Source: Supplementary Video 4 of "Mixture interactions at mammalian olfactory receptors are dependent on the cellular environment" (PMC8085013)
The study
The authors express Olfr73 either in olfactory sensory neurons of rodents, using a viral vector, or in cultured cells, and measure responses to single odorants and to two-odorant mixtures, given as short pulses or for a long time.

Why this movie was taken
It is the mixture test in cultured HEK293 cells. The cells carry untagged Olfr73 and the calcium sensor GCaMP3 from one plasmid, plus a cAMP-gated channel (CNGCmut) that lets calcium in when cAMP rises, so GCaMP3 brightness is an indirect readout of cAMP. The same cells had earlier been given eugenol alone and left 15 min to recover. Here they are incubated for 10 min with eugenol (100 µM) mixed with methylisoeugenol (MIEG, 1 mM). Single panel in false colour on dark blue; the colour scale is not explained. Acquired at 1 frame per second; the file may contain repeated frames, so elapsed time is unsure. When the mixture is added is not marked in the frames seen. No scale is given.

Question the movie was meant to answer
Does the GCaMP3 signal of these cells change during long exposure to the mixture, and if so in which cells and with what time course?

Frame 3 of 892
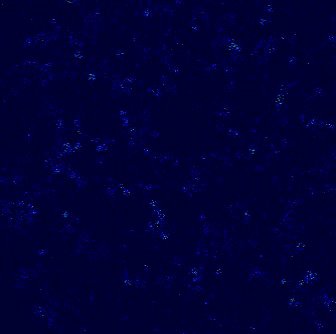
These HEK293 cells carry a borrowed olfactory pathway. Olfr73 sits in the membrane as a G-protein-coupled receptor. When an agonist such as eugenol binds, the receptor should act through stimulatory G proteins to drive adenylyl cyclase. The resulting cAMP opens CNGCmut, calcium enters, and GCaMP3 brightens. A cell's signal therefore reflects the balance between cAMP production and breakdown, and between calcium entry and removal. It also depends on how much receptor, channel and sensor that cell carries, so responses should be uneven.

The experiment offers eugenol together with tenfold more MIEG, and earlier work on MIEG points both ways. At equal concentration it strongly suppressed the eugenol response of this receptor [PMC5915184], yet alone it activated Olfr73 in a reporter assay with an EC50 near 131 µM [PMC4598832]. A strong antagonist should keep the cells quiet; a weak agonist at 1 mM could activate them by itself. The cells have already met eugenol, and several were still raised when that recording ended, so residual desensitisation or residual calcium is possible.

At this point the cells appear to be at rest: GCaMP3 gives only faint, grainy patches, and no cell body is filled with signal. The movie opens on a blank frame, so the display shows change from that moment, and darkness means no change, not absence of calcium. The patches probably mark cells with enough sensor for small fluctuations to show. The empty central area could hold no cells or merely silent ones.

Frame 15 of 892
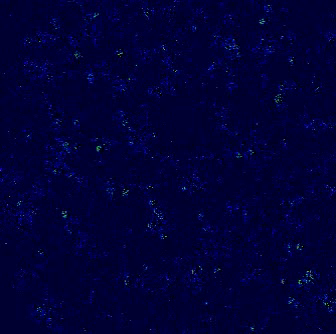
The cells are still essentially at rest, with no sign yet that the cAMP pathway has been engaged. The faint GCaMP3 patches keep their places while their grains flicker, which strengthens the earlier guess that they mark real sensor-expressing cells and not only noise. The slight overall gain in contrast came almost at once and then levelled off, in patches everywhere. That is what noise and slight movement give as soon as images are compared with a fixed starting frame; calcium entering through CNGCmut should build up and fill cell bodies.

One small spot left of the empty centre becomes a little more compact and brighter. A spontaneous calcium fluctuation in a single cell could do this, but the change is close to the flicker and is not a clear response. Because the time of odorant addition is unmarked, this quiet could be a pre-stimulus baseline, so it does not yet show that MIEG is blocking eugenol.

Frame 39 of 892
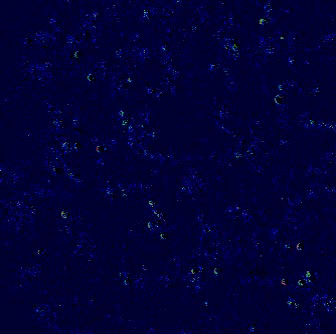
The cells still show no recognisable cAMP-driven calcium response; what has grown is most likely a small common displacement. Several compact, probably rounded and strongly sensor-expressing cells now have a GCaMP3 crescent on one side and a dark gap on the other. The crescents sharpen gradually and face the same way in cells far apart. Calcium entering through CNGCmut should spread through the cytosol and brighten whole cell bodies, with no reason to favour one shared side. A slight sideways shift measured against a stored baseline image would give exactly this paired gain and loss, which supports the idea that the display is baseline-subtracted.

The brightening spot left of the empty centre, which I considered a calcium fluctuation, is now one of these crescents, so displacement is the better reading. Stage drift or solution flow could cause it, so it does not date odorant arrival. Small calcium changes could be hidden beneath it.

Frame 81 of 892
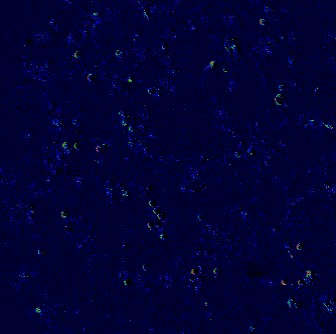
The cells still give no cAMP-driven calcium response that I can recognise: no cell body fills with GCaMP3 signal, and the paired crescents and gaps persist with the same facing. They are slightly crisper in several cells, as expected if the small displacement is still growing.

Two compact cells, one right of the upper empty centre and one near the lower left edge, look fuller than crescents by the end. These could be isolated calcium rises, but they emerge only in the last moments, so they need to persist before I call them responses. The first also deepens its dark gap as it brightens, which suggests that this cell shifted.

At lower right, one large, spread cell falls below its surroundings. In the earlier eugenol-alone recording a cell of the same outline lit up and was still bright at the end, so it probably began this recording with leftover calcium that is now being cleared. A focus change is less likely, because cells beside it keep their signal. Meanwhile the grainy signal thins in several weakly labelled patches. With addition unmarked, continued quiet cannot yet be credited to MIEG antagonism.

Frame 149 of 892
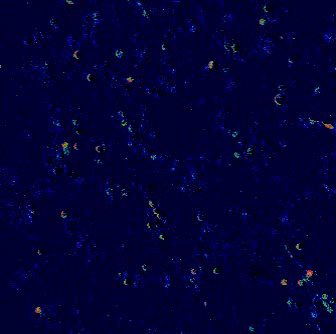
A few scattered cells now appear to be gaining calcium on their own schedules, the first change that displacement alone does not explain well. The compact cell near the lower left edge, one of my two candidates, fills with GCaMP3 signal early and stays bright. An elongated cell at the right edge follows with a sustained climb, and cells at left and lower right brighten most near the end. Their signal occupies much of the cell body, unlike the shared-facing crescents that persist elsewhere.

The staggered, lasting rises could mean that cAMP is opening CNGCmut in the cells with most receptor or channel, so entry outpaces removal. Spontaneous calcium entry or failing cells would look similar, and odorant addition remains unmarked. Most labelled cells stay quiet, so this is not yet a population response, nor evidence for or against MIEG antagonism. My other candidate, right of the upper empty centre, fluctuates and keeps its dark gap, so it remains doubtful.

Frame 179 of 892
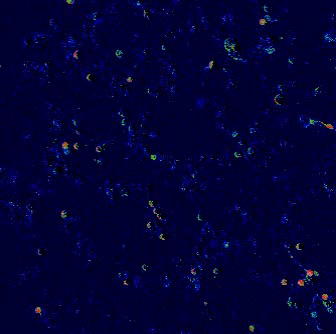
More cells are joining the calcium rise, and none of the clear early responders has returned to rest, so calcium entry is outpacing removal for long stretches rather than in brief spikes. In the lower-right cluster, the neighbour of the first bright cell fills with GCaMP3 signal early, and a cell nearer the edge follows. A previously weak cell to their left climbs gradually, while cells on the lower rim of the empty centre and in the large upper-right patch gain mostly near the end. In the elongated cell at the right edge, signal also strengthens along its process.

Probably cAMP is rising slowly and cells cross threshold at different times: CNG channels open cooperatively with cAMP, and GCaMP3 responds steeply to calcium. Unequal expression would spread the onsets. Spontaneous or stress-related calcium entry is still possible, and most labelled cells remain quiet. If the mixture is already present, MIEG is not silencing every cell. My doubtful candidate right of the upper empty centre has narrowed back to a crescent, so I drop it.

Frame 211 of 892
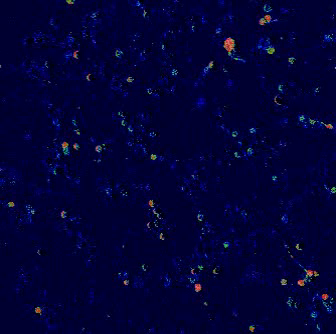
The cells continue to be recruited one by one, and each switches over fairly quickly once it starts. The large upper-right patch behaves as one cell or a tight clump: its body fills with GCaMP3 signal over roughly 15 frames, then holds at a plateau, while its thin process stays dimmer. A cell in the lower middle starts later and rises just as steeply. The neighbour of the bright cell near the top right also fills, and cells at the left and right edges begin only near the end.

A long quiet phase followed by a steep rise fits slowly accumulating cAMP that reaches the cooperative range of CNGCmut. The plateau could be balanced calcium entry and removal, or simply saturation of sensor or display. Onsets are scattered across the field with no spreading front, so the timing looks set within each cell. Most early responders stay bright, although signal in the elongated right-edge cell narrows slightly. The growing recruitment makes isolated failing cells a weaker explanation, but with addition unmarked, general stress remains possible.

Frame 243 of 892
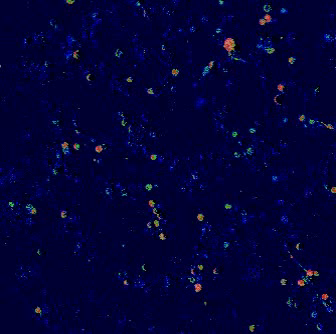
Recruitment is near its busiest across the culture, and most cells that start keep climbing. On the right of the central group, one compact cell climbs from a partial crescent to a filled body. Two of its neighbours, nearly silent before, brighten around mid-interval and stay bright, and a cell within the short vertical column fills progressively. Left of the empty centre, the cell I first read as a displacement crescent now fills with GCaMP3 signal, so a crescent does not rule out a later response. Cells in the upper middle and above the large crescent on the right also gain. With no travelling front, each onset still looks set within the cell, consistent with cAMP reaching the working range of CNGCmut at different times.

Sustained entry is not universal, however. A cell near the left edge drops sharply and stays weaker while the pair beside it rises, and the elongated right-edge cell, one of the first to respond, sags slightly. In these cells calcium removal or calcium-dependent feedback on the channel or cAMP production may be winning; spontaneous calcium activity is another possibility. The large upper-right cell keeps its plateau. Growing recruitment suggests a population response, but unmarked addition still prevents attributing it to the mixture.

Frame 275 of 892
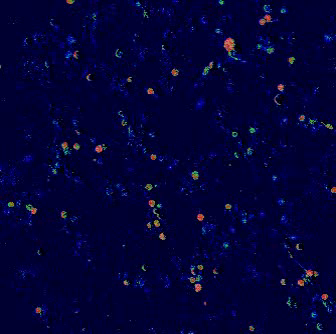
The calcium rise is deepening in recruited cells while new cells still join, so entry through CNGCmut probably keeps outrunning removal. Right of the central column, the compact cell that was climbing fills with GCaMP3 signal by about mid-interval and then holds, and its upper neighbour follows more gradually. A cell in the upper middle goes from partial to filled at a similar time. Just below the empty centre, a barely visible cell strengthens slowly, then fills steeply in the last frames, repeating the pattern of a lag followed by a fast rise that cooperative channel opening would give.

At the left edge, where one cell had dropped, signal is stronger again, so that fall was probably not a permanent shutdown. To the right of the empty centre, weak responders hold or gain slightly; they alternate between rim and filled body from moment to moment, so a passing dim middle there says nothing about calcium. Onsets still follow no front, and the shared-facing crescents persist, so not every bright edge is a response.

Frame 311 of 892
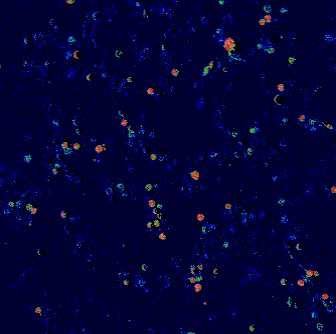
Calcium is still climbing in newly recruited cells while it eases in a few earlier ones, so the culture looks like many separate cAMP-calcium balances rather than one shared switch. Up and left of the empty centre, a cell that showed only a crescent fills with GCaMP3 signal over about the first 18 frames, then holds. Below the empty centre, the cell caught in its steep rise reaches a filled plateau by about two-thirds of the interval. Near the left side, an almost silent cell brightens at mid-interval and stays weakly bright, suggesting less receptor, channel or sensor.

Meanwhile the elongated right-edge cell, one of the first to respond, continues to sag, and a left-edge cell weakens again. Calcium feedback, phosphodiesterase activity or receptor desensitisation could reduce entry there, though a small focus change is possible. The responder on the lower rim of the empty centre and most strong responders hold, so cell-wide desensitisation is not evident.

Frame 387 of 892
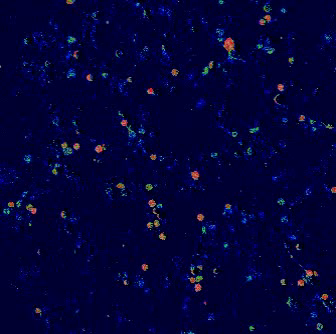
Recruitment seems to be slowing: over a longer interval only a few cells clearly switch on, while most earlier responders hold their raised calcium. The clearest is in the lower middle, left of the bottom cluster, where a crescent fills with GCaMP3 signal around mid-interval and keeps strengthening. A weak cell above and left of the central column climbs more gradually, one near the left edge brightens late, and an upper-left crescent thickens. These late rises fit cells with less receptor or channel, or faster cAMP breakdown, reaching CNGCmut's working range last.

Several early responders ease without returning to rest: the elongated right-edge cell, the lower-left cell and one of the top-right pair all decline slowly, as does one of an adjacent pair at centre left while its partner edges up. Opposite changes side by side make a field-wide focus change or bleaching a poor explanation; local feedback or calcium removal is likelier. With most cells sustained, any adaptation is slow or partial. If the mixture is present, MIEG is not keeping these cells silent, though odorant dependence remains unproven.

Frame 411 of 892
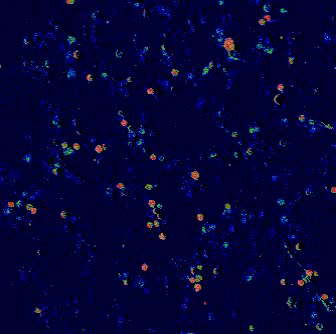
The culture is now mostly holding its raised calcium, with almost no new recruits and only small adjustments in individual cells. Most bright bodies, including the large upper-right cell and the cell on the lower rim of the empty centre, keep their GCaMP3 signal, so entry and removal are probably near balance there, although saturation could hide further rises.

The weak cell above and left of the central column completes its slow climb. A cell just below and left of the large upper-right patch dims slightly, and the early right-edge responder continues its slow sag; both changes are small enough that focus or movement could contribute. A population this steady means that cAMP production must be keeping pace with breakdown in most recruited cells.

Thin processes at the right edge and lower right stand out more, but the large right-hand crescent and its dark gap also strengthen, so increasing displacement may explain this better than local calcium entry.

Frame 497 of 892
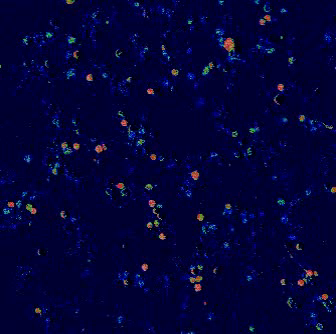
The culture stays on its raised-calcium plateau, but more of the established responders ease than intensify, so calcium entry is probably no longer gaining on removal. GCaMP3 signal weakens without returning to rest in a compact upper-middle cell, a cell right of the central column and the elongated cell at the right edge, the last continuing a decline that began soon after its early peak. The large upper-right cell, the lower-rim cell and many others hold, which argues against uniform bleaching or synchronous desensitisation. Slow adaptation, through receptor desensitisation, phosphodiesterase activity or calcium feedback, may therefore be acting in some cells only.

A few late gains continue: an upper-left crescent fills out gradually, and weak signal gathers around the bright cell left of the column, probably from a poorly expressing neighbour or from spreading or movement. The thin lower-right process and the large right-hand crescent both weaken, supporting displacement or focus rather than local calcium entry there. Persistent signal still suggests incomplete antagonism by MIEG, if the mixture is present.

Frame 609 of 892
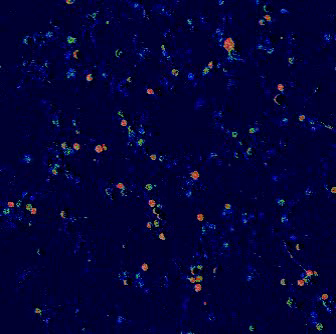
The culture holds its raised-calcium plateau: I see no clear new recruits, and the large upper-right cell and most compact responders keep their GCaMP3 signal. Holding this long probably requires continuing cAMP production, or very slow breakdown, to keep CNGCmut open. The channel cannot be strongly self-limiting in these cells, although sensor or display saturation could hide a modest decline.

Small, opposite adjustments continue on top of the plateau. At centre left, the left cell of the adjacent pair weakens while its partner stays bright, and one of the top-right pair also eases. The responder right of the central column, which had been fading, reaches its lowest level soon after the interval begins and then climbs back over the rest of it. This reversal makes lasting receptor desensitisation or cell damage unlikely there; shifting cAMP or calcium removal fits better.

The faint signal around the bright cell left of the column thins, so I no longer read it as recruitment of a poorly expressing neighbour. Deeper dark gaps in the column and bottom cluster suggest continuing displacement.

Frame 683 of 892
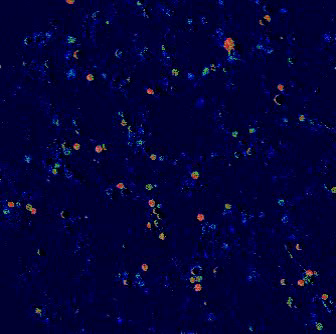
The raised-calcium plateau is starting to erode, because far more responders are losing calcium than gaining it while most strong ones still hold. The clearest fall is in the cell up and left of the empty centre: its filled body begins to fade soon after mid-interval and has lost close to half its GCaMP3 signal by the end. A bottom-cluster cell fades until a rim remains, the elongated right-edge cell loses the last of its body signal late in the interval, leaving a thin line, and the left cell of the centre-left pair thins further. The compact cell left of the large upper-right patch changes within a few frames, its dark gap brightening as its bright side fades, so this is a shift of the cell and not calcium loss.

Many falls begin within the last third of the interval, probably as cAMP slips below the steep working range of CNGCmut. A common trigger such as washout, met by cells with unequal reserves, would look like this; in the eugenol-alone recording of the same cells, the decline also starts near frame 700. Phosphodiesterase activity, receptor desensitisation or calcium feedback could also contribute. The large upper-right and lower-rim cells still hold.

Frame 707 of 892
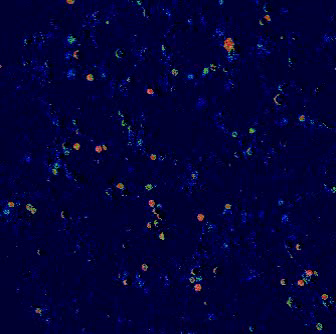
The loss of calcium is spreading to more cells, and some now switch off as steeply as they switched on. The cell just below the empty centre, which had filled quickly and held a long plateau, loses most of its GCaMP3 signal in the first half of the interval and does not recover. The compact cell above the large right-hand crescent fades over a similar span, half gone by mid-interval and almost dark by the end, while the crescent beside it stays in place, so local drift or focus is a poor explanation.

A rapid fall after a long plateau fits cAMP slipping below the cooperative range of CNGCmut, after which pumps clear the calcium. Washout, receptor desensitisation, phosphodiesterase activity or calcium feedback could drive this; loss of sensor from a failing cell is less likely but possible. The cell up and left of the empty centre completes its fall, and a lower-middle cell and one of the left-edge pair thin more gradually. Many others still hold. Staggered falls do not exclude a shared washout, because each cell would cross its channel threshold only when its own cAMP had run down.

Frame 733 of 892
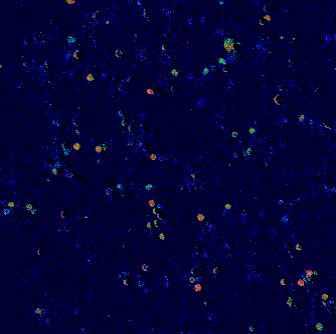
The decline now reaches the strongest responder: the large upper-right cell, which had held its plateau since early recruitment, loses GCaMP3 signal from the first part of the interval and, after wavering, ends clearly weaker but not at rest. Its plateau was therefore not permanently self-sustaining; probably cAMP has fallen far enough that entry through CNGCmut no longer keeps up with removal. A large store of active channel, or sensor saturation, could have hidden an earlier decline.

The bright cell above and left of the central column falls faster, from filled early in the interval to a weak remnant by its end, and the brighter of the left-edge pair falls alongside it. A lower-middle body thins back to a crescent. Bright cells in the upper middle, bottom cluster, lower-right cluster and lower rim persist, so switching-off remains staggered. Differences in desensitisation, cAMP breakdown or calcium feedback would do this, and so would one slow washout exposing unequal thresholds; the movie does not favour either. A spot below and left of the large cell brightens only at the end, too briefly to call a new recruit.

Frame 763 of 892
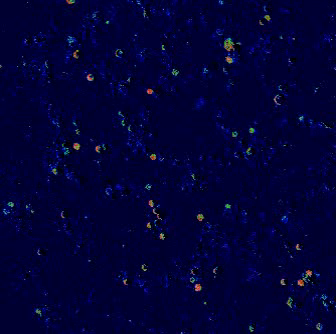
The decline continues cell by cell, with calcium entry through CNGCmut probably failing to match removal in more cells. Left of the empty centre, a strong responder that had held a long plateau sinks steadily to a crescent. At the right edge, the compact cell beside the thin process loses much of its GCaMP3 signal while the process, whose own cell body had already faded, is unchanged. Near the lower-right corner, one cell drops around mid-interval to a faint remnant. The left-edge cells also weaken.

The large upper-right cell instead steadies at its reduced level, so its loss is partial so far, perhaps because cAMP production and breakdown have reached a new balance. Strong responders in the upper middle, bottom cluster, lower rim and nearby lower-right cluster hold, so decline still varies between cells.

The spot I noted below and left of the large cell now looks like a loose cell or fragment: it slides beneath that cell, slows and stays bright. Its brightness could reflect displaced sensor, better focus or high calcium, so I would not count it as recruitment.

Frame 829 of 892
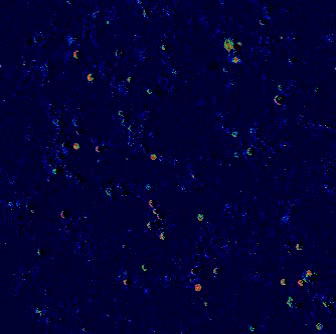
Calcium is now draining from one of the last strong holdouts, with no clear new recruits, so cAMP is probably falling too low to keep CNGCmut open in most cells. The compact upper-middle cell starts filled, loses GCaMP3 signal step by step from the first third of the interval, and ends as a small crescent. This slower slide, unlike the steep switch-offs seen earlier, suggests gradually shrinking entry that removal overtakes.

The small cell above the responder right of the central column fades by mid-interval, and that responder weakens. The top-right pair, the rightmost responder beside the empty centre and the left-edge cells also fall. Yet the lower-rim cell stays filled at the level it reached during recruitment, as do the main bottom-cluster cell and one at centre left with only a slight loss, while the large upper-right cell stays at its reduced level. Desensitisation, phosphodiesterase activity or slow washout with unequal thresholds all remain possible.

The bright body beneath the large cell slides farther sideways, supporting a loose cell or fragment.

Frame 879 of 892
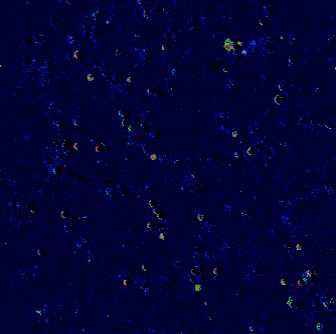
The slow loss of calcium now reaches the holdouts I had singled out, so removal probably outpaces entry through CNGCmut in most responders, at different speeds. The main bottom-cluster cell keeps a filled body but loses GCaMP3 signal gradually. The centre-left cell fades through the first half and is reduced to a crescent soon after, and the responder right of the central column breaks into a weak remnant. Two cells in the lower-right cluster also thin.

The lower-rim cell still holds, and the large upper-right cell stays partly raised, so the culture has not returned to rest. Staggered recruitment, a long plateau and an incomplete, uneven decline fit cAMP rising and then slipping through each cell's own threshold. The eugenol-alone recording of these cells runs the same course, including a slow tail with some cells still raised, so this shape is not peculiar to MIEG and is what the end of exposure could produce. Desensitisation and phosphodiesterase activity are not excluded.

The body beneath the large cell slides farther, stretches and almost disappears at the end; its dimming is probably movement out of focus, not a calcium signal.

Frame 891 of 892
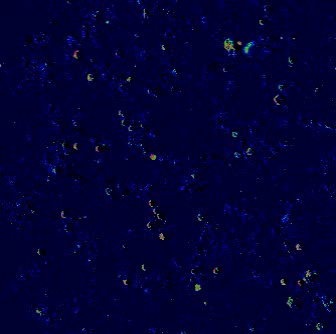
The culture ends still partly activated, and over these last frames calcium is nearly steady. The lower-rim cell stays filled, the main bottom-cluster cell stops its visible decline, and the large upper-right cell keeps its reduced level, so cAMP production or slow cAMP clearance probably still supports some entry in these cells. The responder right of the central column loses a little more GCaMP3 signal. A cell right of the empty centre ends as a ring, but it has alternated between ring and filled body throughout, so this is not evidence of calcium loss.

The body beside the large cell returns brightly, then swings, dims and brightens within a few frames. It is probably still tethered; tumbling through focus explains its flicker better than calcium.

Overall, the movie shows delayed, staggered recruitment, a long plateau and uneven decline. The eugenol-alone recording of the same cells has a very similar shape and duration, with more cells recruited. If the mixture was present throughout, MIEG therefore did not silence the cells or clearly prolong their response. Whether it reduced the response, or itself contributed as an agonist, needs an MIEG-alone control and a repeat of eugenol after the same recovery.

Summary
These HEK293 cells carry a borrowed olfactory pathway: Olfr73 should drive cAMP production, cAMP opens CNGCmut, calcium enters, and GCaMP3 brightens. The cells rest until about frame 81 (times in parentheses assume one frame per second, which is uncertain). A first cell fills near frame 85 and scattered cells follow by frame 149 (2.5 min). More join one by one until about frame 387 (6.5 min), often with a steep rise after a long lag and no travelling front; most strong responders pass half-height between about frames 130 and 290. The culture then holds a plateau to about frame 660 (11 min), so entry probably balances removal, although some early responders sag throughout. Loss is widespread by frame 683 (11.4 min), proceeds cell by cell, and is incomplete at frame 891 (14.9 min).

Washout is at least as good an explanation of the decline as desensitisation: first response to widespread decline spans close to the 10 min incubation, and the eugenol-alone recording of the same cells falls in the same staggered way. Paired crescents and dark gaps are mostly displacement against the starting frame, not calcium.

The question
The movie answers this largely. The GCaMP3 signal clearly changes, in many scattered cells but not all: quiet at frame 3, early responders at 179, a broad raised state at 387, declining at 707, and only a few filled cells at 891. The time course is delayed, staggered, sustained for several nominal minutes, then unevenly falling.

The eugenol-alone recording gives the nearest comparison. From half-rise to half-fall of the bright area, the response lasts about 530 frames with the mixture and 545 with eugenol alone, and cells that responded early to one tended to respond early to the other. The mixture lit fewer cells (about 75 bright spots against 100) and roughly half the bright area. So MIEG did not prevent activation or clearly prolong it. The smaller response could be partial antagonism, but also desensitisation after the first exposure or calcium already raised at the start. Nor can MIEG's own agonism be excluded, since it activated Olfr73 alone in another assay [PMC4598832] although it suppressed eugenol responses in others [PMC5915184]. Odorant arrival is unmarked in both recordings, so latencies cannot be compared safely.

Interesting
1. Individual cells switch on steeply at scattered times, in a partly repeatable order across the two recordings. Slow cAMP accumulation meeting cooperative channel opening, with each cell's expression setting its threshold, could explain this. The pattern is clear; the cause is moderately likely. Imaging a cAMP sensor alongside a calcium sensor, and measuring receptor and channel per cell, would test it.

2. Plateaus differ between neighbours in the same solution. The cell on the lower rim of the empty centre holds steady from about frame 243 to the end, although after eugenol alone it had switched off by about frame 810. The elongated right-edge cell instead sags from soon after its peak. Different cAMP clearance, receptor desensitisation or calcium feedback could do this; I am sure of the behaviours, unsure of the mechanism. Phosphodiesterase inhibition, calcium buffering and forskolin to bypass the receptor would help.

3. Cells still raised at the end of the eugenol-alone recording rarely show a strong new rise here (2 of 10, against 31 of 45 others), and one large lower-right cell first drops below its starting level, then recovers by about frame 200. Incomplete recovery, with calcium or cAMP still high at the start, is moderately likely; residual display offset is possible. Absolute baseline fluorescence, longer recovery and reversed odorant order would test it.

